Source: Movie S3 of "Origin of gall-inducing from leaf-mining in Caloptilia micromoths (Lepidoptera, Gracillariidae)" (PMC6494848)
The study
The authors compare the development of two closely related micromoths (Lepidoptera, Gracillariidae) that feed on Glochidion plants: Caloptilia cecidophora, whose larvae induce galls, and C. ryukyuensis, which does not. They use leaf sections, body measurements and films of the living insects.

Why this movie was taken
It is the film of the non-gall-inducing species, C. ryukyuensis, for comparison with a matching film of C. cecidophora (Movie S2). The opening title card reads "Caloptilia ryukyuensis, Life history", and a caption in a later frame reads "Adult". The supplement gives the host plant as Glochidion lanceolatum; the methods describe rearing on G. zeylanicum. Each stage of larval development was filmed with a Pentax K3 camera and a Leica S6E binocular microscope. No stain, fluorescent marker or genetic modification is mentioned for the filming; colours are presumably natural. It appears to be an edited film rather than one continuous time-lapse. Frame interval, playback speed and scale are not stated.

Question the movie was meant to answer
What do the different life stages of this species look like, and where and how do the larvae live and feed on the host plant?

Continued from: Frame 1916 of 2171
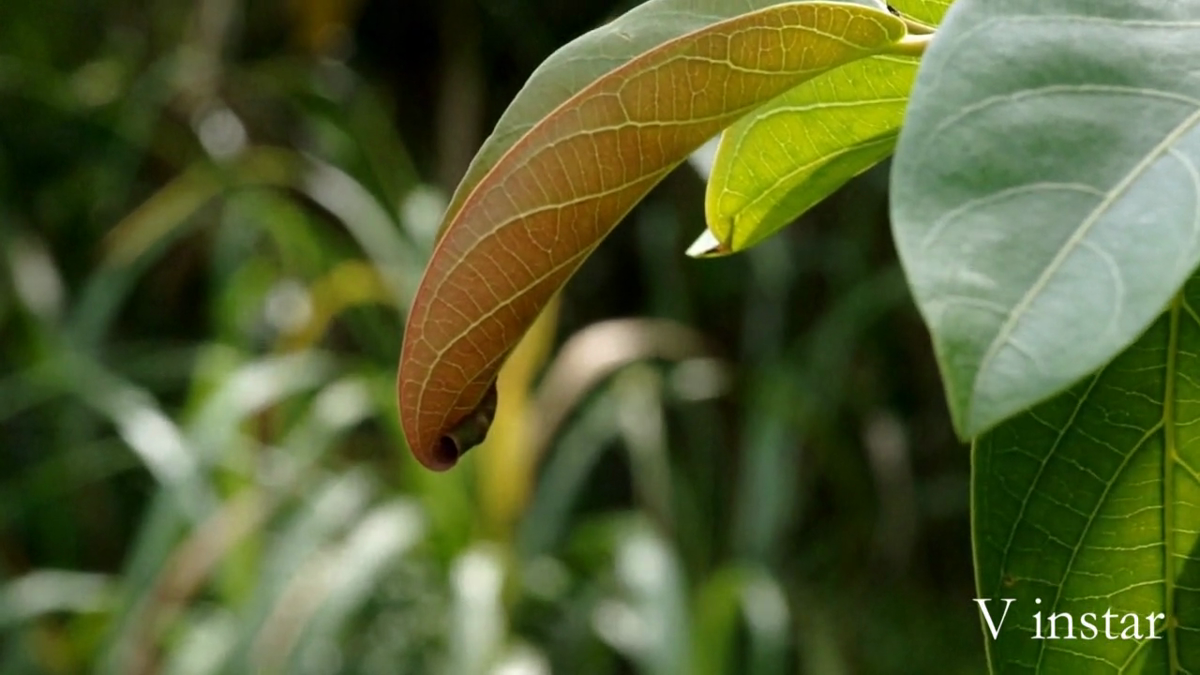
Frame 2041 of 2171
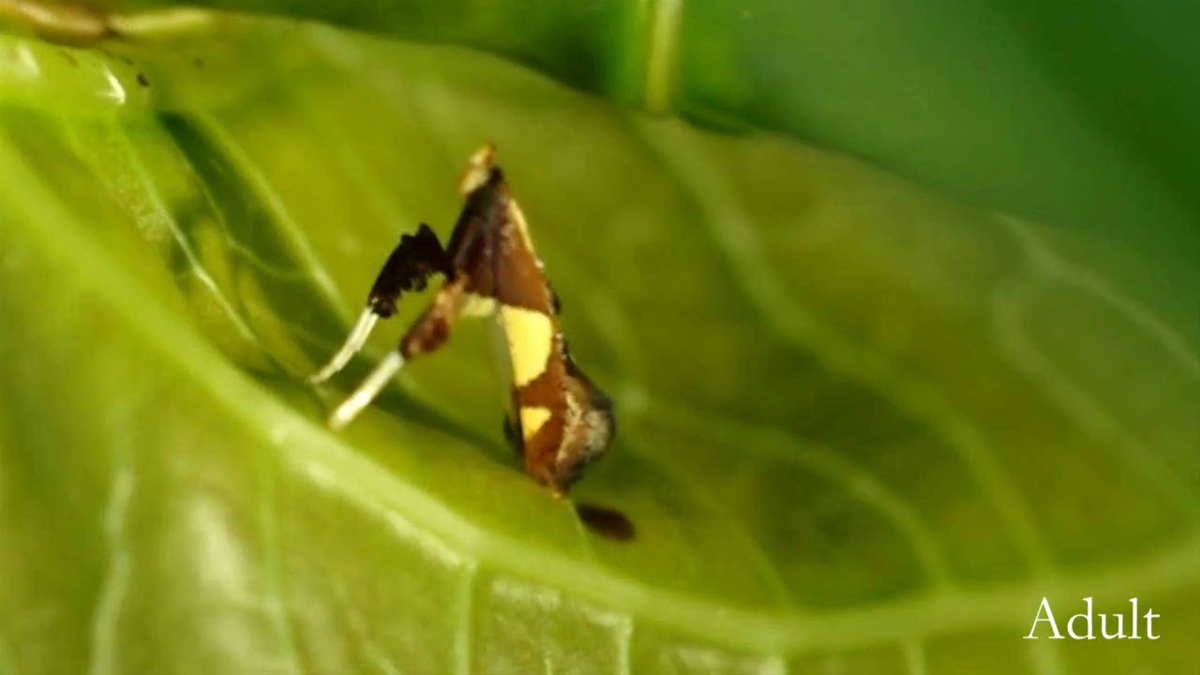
The life cycle closes with the moth on a leaf, after the fifth-instar larva was last placed in its leaf roll. The closer view of that roll shows its construction: the blade is wound spirally with its glossy, probably upper surface outward and its raised-vein underside inward, so the hidden larva probably eats from the lower face. The roll does not tighten and the blade beyond it looks nearly intact, with no obvious gall-like swelling.

The film then skips pupation and emergence, during which larval tissues are rebuilt into wings, scaled legs and reproductive organs. The adult first appears small on a leaf's underside, beside a dark, tightly curled stretch of the same blade with a browned edge. This may be an old larval roll, though nothing shows that this moth came from it. It stands in place, and the closer view shows its forebody raised on pale tarsi and its brown, yellow-patched wings closed over the abdomen. The dark scale tufts on its legs and the bold patches may break up its outline. A resting female could be near egg-laying sites, but its sex is unclear, and neither egg-laying nor feeding is visible.

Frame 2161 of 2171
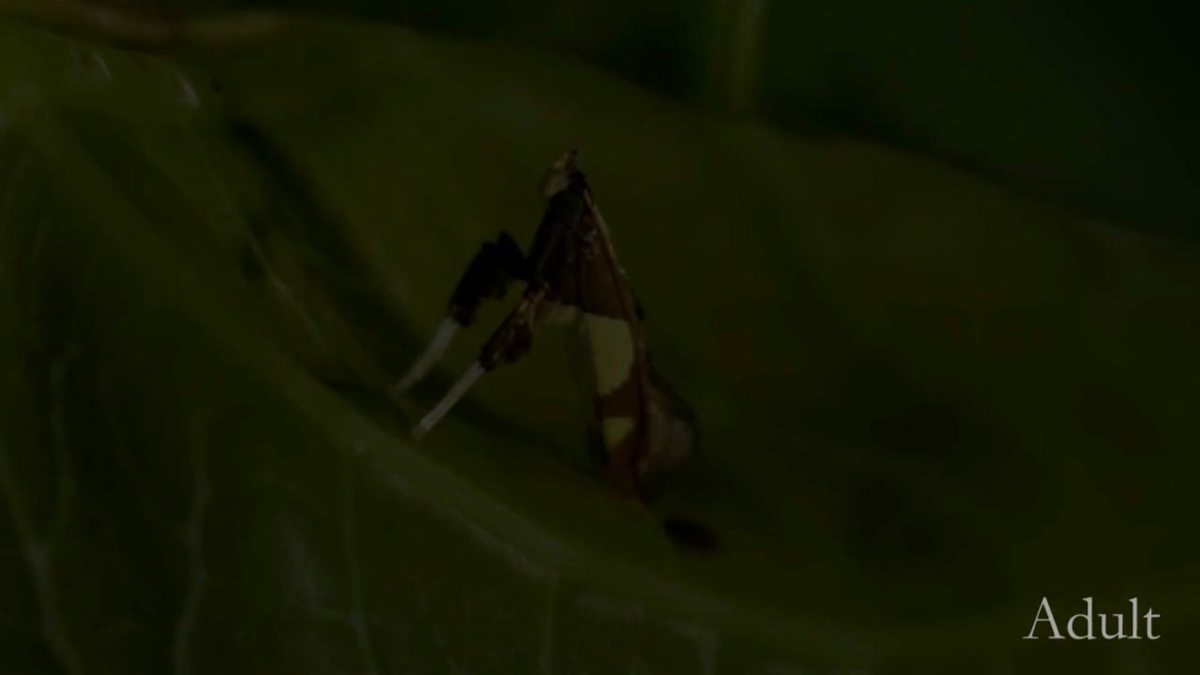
The adult moth keeps its resting stance, with wings closed and forebody held up on the same tarsal footholds, but it is not wholly still: near the end a thin antenna changes its angle, lying along the wing edge at some moments and swung out from the head at others. The antenna is a major organ of smell, so the moth may be sampling the air while it rests. It does not step or open its wings before the film fades out; its other small displacements are shared with the leaf, and its scales sharpen only through refocusing. The still body probably helps a small moth escape notice, but such a short view cannot show its usual activity, sex or egg-laying.

Across its stages, the film supports a shift from shallow mining, probably on cell sap, in the first two instars, to probable mesophyll chewing in a roofed mine in the third, then a silk-bound leaf shelter in the fourth and a leaf roll in the fifth. No stage shows obvious gall-like swelling, so this larva appears to reshape the leaf mainly by eating tissue and pulling the blade with silk. Subtle thickening or cell division would need leaf sections to exclude.

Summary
*Caloptilia ryukyuensis* exploits young *Glochidion* leaves by changing body form and feeding site as it grows. Times are frame numbers because the film is edited and has no stated time scale. The first-instar larva (161–628) is flat and translucent, in a shallow mine that starts beside the egg. Its dark mouthparts work in place (249–429), and it sweeps its head while the thorax stays anchored (433–621), probably slicing cells and drinking sap. The second instar (629–904) remains a translucent miner whose mouthparts open and close about every 12 frames. The third instar (905–1688) is a rounder caterpillar with a dark gut, at first under a leaf roof. It swings its forebody repeatedly (1046–1371), probably feeding at first and then spinning silk. Once the roof is opened, almost certainly by hand, it lies beside sharply bounded hollows, probably eaten mesophyll (1481–1686). The fourth instar (1693–1837) shuttles about nine times between the leaf face and a coiled leaf tip, almost certainly binding it with silk. The fifth-instar leaf roll hides its occupant (1841–1981). Pupation is skipped, and the adult rests on a leaf, moving only an antenna (1985–2161).

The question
The movie answers the question partly. It shows clearly what the first four larval instars and the adult look like, and where the larvae live: in a shallow mine (161–904), under a leaf roof (905–1477), then at a coiled leaf tip (1693–1837). A related *Glochidion* feeder, *C. xanthopharella*, follows the same order of epidermal mine, tentiform mine and leaf roll (PMC12895181). The fifth instar is represented only by its roll, and the egg only by a captioned patch; no pupa appears.

How they feed is less certain. Sap-drinking is inferred from flat bodies, head sweeps and beating mouthparts; small spots sliding back from the second instar's head (813–901) could be swallowed material. Chewing is inferred from dark guts, probable frass and pale, scalloped hollows (1373–1686). No cut cell, third-instar bite or feeding in the roll is resolved. No obvious gall-like swelling appears, but leaf thickness was not measured.

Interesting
1. The first instar's head sweeps while the chloroplast-rich grain beneath it keeps its pattern (433–621). This could mean that it feeds in the epidermis and spares photosynthetic tissue, as reported for the early instars of the gall-inducing *C. cecidophora* (PMC6812778). Confidence is moderate, because depth is unknown and the second-instar mine browns. Leaf sections through occupied mines and chlorophyll fluorescence imaging could test it.

2. The third instar's rhythmic swings beneath a creased roof (1169–1371, one every 33 to 40 frames) resemble the fourth instar's faster two-point shuttle (1693–1837, one every 16 to 20 frames). Silk use may begin inside the mine, before shelter-building. Confidence is moderate, since no thread was seen, the first instar also swept and playback speeds may differ between shots. Polarised light or electron microscopy of mine roofs could reveal silk; blocking the spinneret should prevent folding.

3. The exposed third instar's pale patch stops at a thick vein (1573–1686). Vein toughness may limit where this larva feeds, although second instars can lie across veins (629–761). Confidence is low to moderate, as no bite was seen. Time-lapse of patch edges, combined with vein toughness measurements, could test it.

